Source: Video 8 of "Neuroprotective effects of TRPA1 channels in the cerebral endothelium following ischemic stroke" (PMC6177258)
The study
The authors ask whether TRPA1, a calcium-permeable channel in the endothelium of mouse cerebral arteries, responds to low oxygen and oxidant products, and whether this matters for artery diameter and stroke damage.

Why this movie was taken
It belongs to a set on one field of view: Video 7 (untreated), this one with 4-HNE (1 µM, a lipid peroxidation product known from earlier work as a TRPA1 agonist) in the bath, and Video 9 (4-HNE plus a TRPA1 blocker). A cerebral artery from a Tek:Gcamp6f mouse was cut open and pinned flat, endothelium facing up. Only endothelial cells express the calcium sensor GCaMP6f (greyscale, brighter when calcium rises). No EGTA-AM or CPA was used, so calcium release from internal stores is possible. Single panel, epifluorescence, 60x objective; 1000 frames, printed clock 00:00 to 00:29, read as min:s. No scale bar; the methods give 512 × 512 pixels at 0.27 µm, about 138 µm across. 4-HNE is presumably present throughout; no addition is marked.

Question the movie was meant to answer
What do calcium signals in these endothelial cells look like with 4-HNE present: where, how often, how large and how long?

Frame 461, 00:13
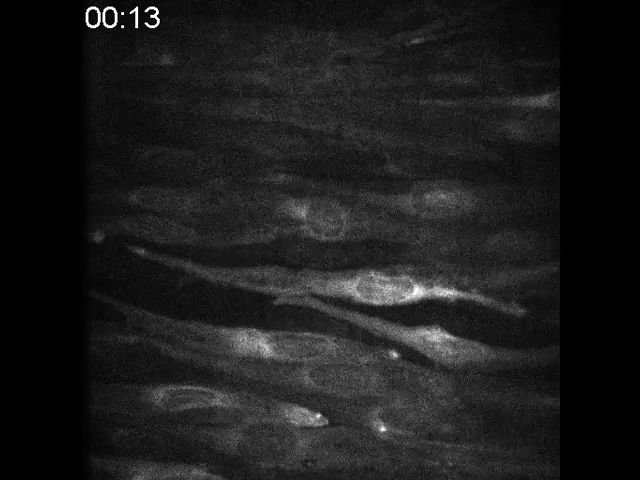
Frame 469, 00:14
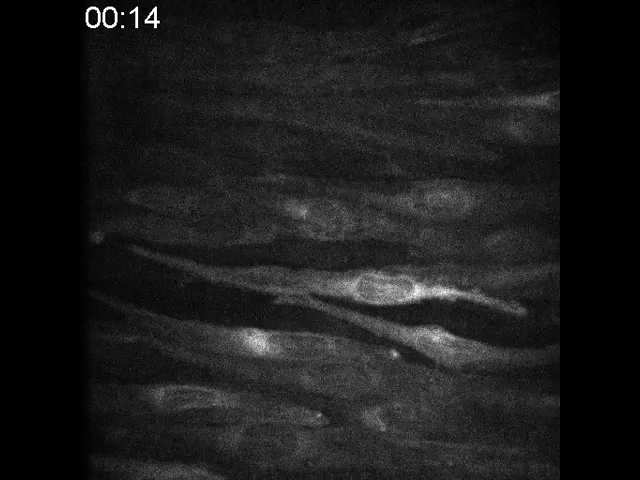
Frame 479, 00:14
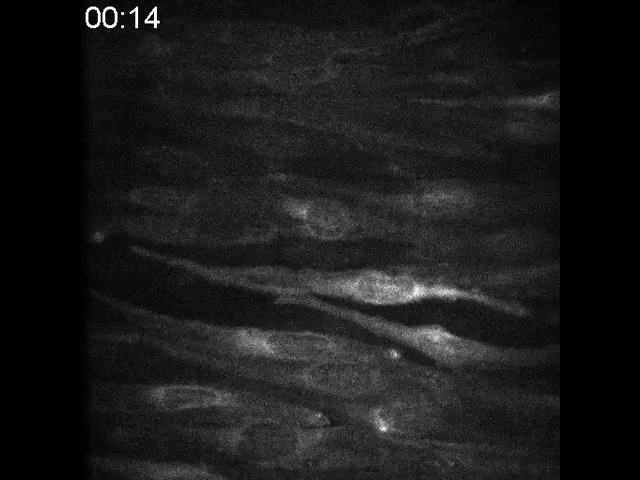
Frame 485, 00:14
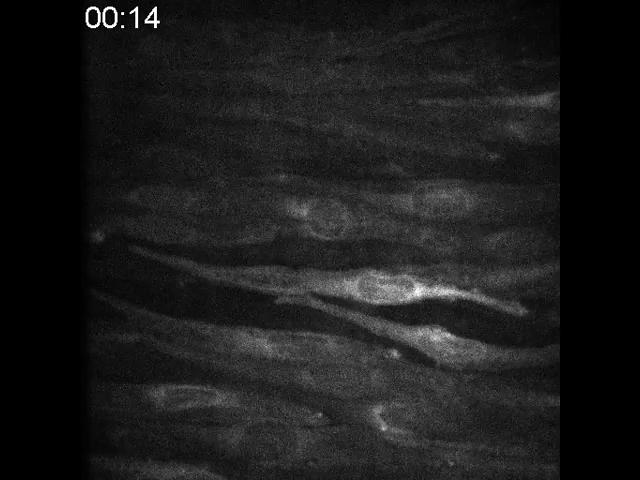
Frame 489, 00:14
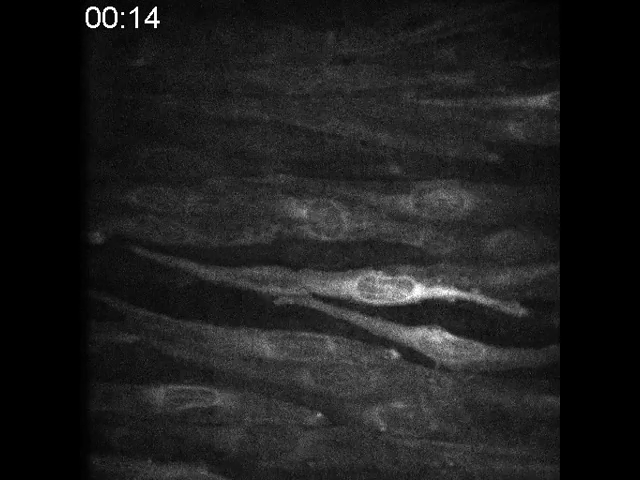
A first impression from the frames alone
Calcium rises as a curved band along the nuclear edge, and the same arc returns about 2 s later. Seen: a bright core at the nuclear edge becomes an arc whose far end brightens while the core does not, then fades within a few frames (479-489). The same core and arc shape reappears at about 565-571, and frame 29 already shows two spots on the same nuclear outline. Established: ER is continuous with the nuclear envelope and carries IP3 receptors. Inference: a row of release sites may fire in sequence along the envelope, which is not expected of a single TRPA1 influx point. A focus shift around 469-499 sharpens outlines, so part of the arc may be optical, but the recurrence at 565 argues for a real structure.

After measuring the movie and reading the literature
Several calcium sites flicker beside one cell nucleus
At one end of one nucleus in an artery-lining cell, what looks like a returning curved band of calcium is several separate spots about 5 micrometres apart, which light up alone or within about a quarter of a second of one another, in varying order.

Untested first: nothing here blocks stores, IP3 receptors or influx at this site, so the calcium source is inferred.

Cells lining an opened cerebral artery flash with brief local calcium rises when 4-HNE is present. The first reader saw a flash at the end of a nucleus stretch into a curved band, return about two seconds later, and proposed release sites firing in a row along the nuclear envelope.

At this one nucleus the band is real but is several sites. The core has 11 peaks and an upper site 5-6 um away has 8. In 4 of 11 core events a separate upper maximum follows within 10 frames; at 483 the relative rise is 1.70 at the core, 0.77 between and 1.25 above, 11 noise sd. The same test passes 0 of 120 quiet frames and 0 of 180 simulated single sources. The upper site also fires alone at 433. One spreading source is therefore rejected. A field-wide brightness change contaminates frames 480-525 but not 23-27, 433 or 573.

Against the reader: 7 of 11 core events, including the two largest, show no separate upper maximum. Part of the V shape is resting brightness. The event at 565-573 is not the same arc; its map at 567 correlates 0.24 with 483 and its brightest spot lies off the curve. Order varies: in frames 21-31 the upper site precedes the core.

Recruitment is possible, not shown. Five of eight upper events follow a core event within 10 frames, against 0.97 by chance (p=0.005), and the reverse order is at chance. Restricted to the active period the result depends on the window, p=0.018 to 0.13. Shared bursting remains. The nuclear envelope is not supported: the rim has the highest event density in 2 of 6 nuclei.

The same-field controls, Videos 7 and 9, show 0 frames passing the test, but they are one recording with different brightness scaling: noise correlates 0.72-0.79 in 14 of 14 frames checked, near zero for most frames one step away. They count as one control of uncertain identity. Nuclei in Videos 1 and 6 were not tested this way.

The paper already attributes larger 4-HNE transients to store release, without site-by-site timing in Figure 2 or Supplementary file 2. The nearest paper opened reports partial IP3 waves and variable events from repeated sites in intact endothelium. What is left as new is one example with timing, at one nucleus: a known kind of behaviour, of low interest.

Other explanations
1. One source spreading over an already bright rim. Tested by simulation: 0 of 180 give a two-peak profile, against four core events that do; also refuted by the upper-only event at 433. For: it suffices for 461, 405 and 673. As the whole explanation 4%.
2. Focus or brightness shift revealing a static arc. For: common brightness swings 0.84-1.10 in 481-525. Against: survives correction; same site active at 23-27, 433 and 573. As the whole explanation 3%.
3. Clustered TRPA1 influx points with no store release. For: sparklets have similar size and duration (mean 17.2 um2, 450 ms). Against: only the paper's population-level contrast; nothing measured at this site. About 30%; untested here.
4. Sites share bursts of activity without recruiting each other. For: window-dependent p values, and in Video 8 short-lag event pairs are in excess at all distances to 30 um. Against: core-then-upper order exceeds upper-then-core. About 35%.
5. An ordered row along the nuclear envelope (the reader's idea). Against: order varies, a bright site lies off the curve, 7 of 11 core events do not continue to the upper site, no consistent rim enrichment over six nuclei. About 7%.

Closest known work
Nearest opened: PMC6341391 (passages): intact rat mesenteric endothelium, a continuum from puff-like events to partial IP3 waves, repeated events of varying size and spread from one site. Same kind of behaviour; differs in species, artery and absence of a TRPA1 agonist. Left as new: only a site-by-site timing example at one nuclear pole in mouse cerebral endothelium with 4-HNE.
PMC6692577 (passages opened): TRPV4 influx amplified by neighbouring IP3 receptors into waves; same inferred mechanism, different channel and artery.
PMC7139994 (passages opened): endothelial TRPV4 deletion changes the distribution of event sizes; store amplification discussed.
PMC6177258 (source, opened): ER release inferred for larger 4-HNE transients; no site sequence.
PMC5702060, PMC8302619, PMC7253181 (abstracts only, not opened): puffs at immobile IP3-receptor sites in cultured cells; KRAP-tethered sites lie beneath the plasma membrane, a caution against assuming the nuclear envelope.

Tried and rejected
Single-source causal kernel: explains 42% of the upper trace, fails at 23-27, 433, 483, 573, 619. Simulated single source: never reproduces the two peaks. Nuclear-rim enrichment over six hand-drawn ellipses: events per 1000 px inside / rim / outside are 15.9/19.6/15.4, 14.0/7.3/14.5, 25.9/22.9/12.4, 0/3.3/1.6, 2.7/4.0/13.7, 6.1/5.7/7.6; rim highest in 2 of 6, so rejected. Event pairs in five movies: short-lag excess at all distances in Video 8; the detector splits broad events, so it cannot prove recruitment; Video 6 has too few events (61). Coupling windows 6, 14 and 20 frames within the active period are not significant. Videos 7 and 9 as two controls: rejected. Lags under 60 ms are unresolved.

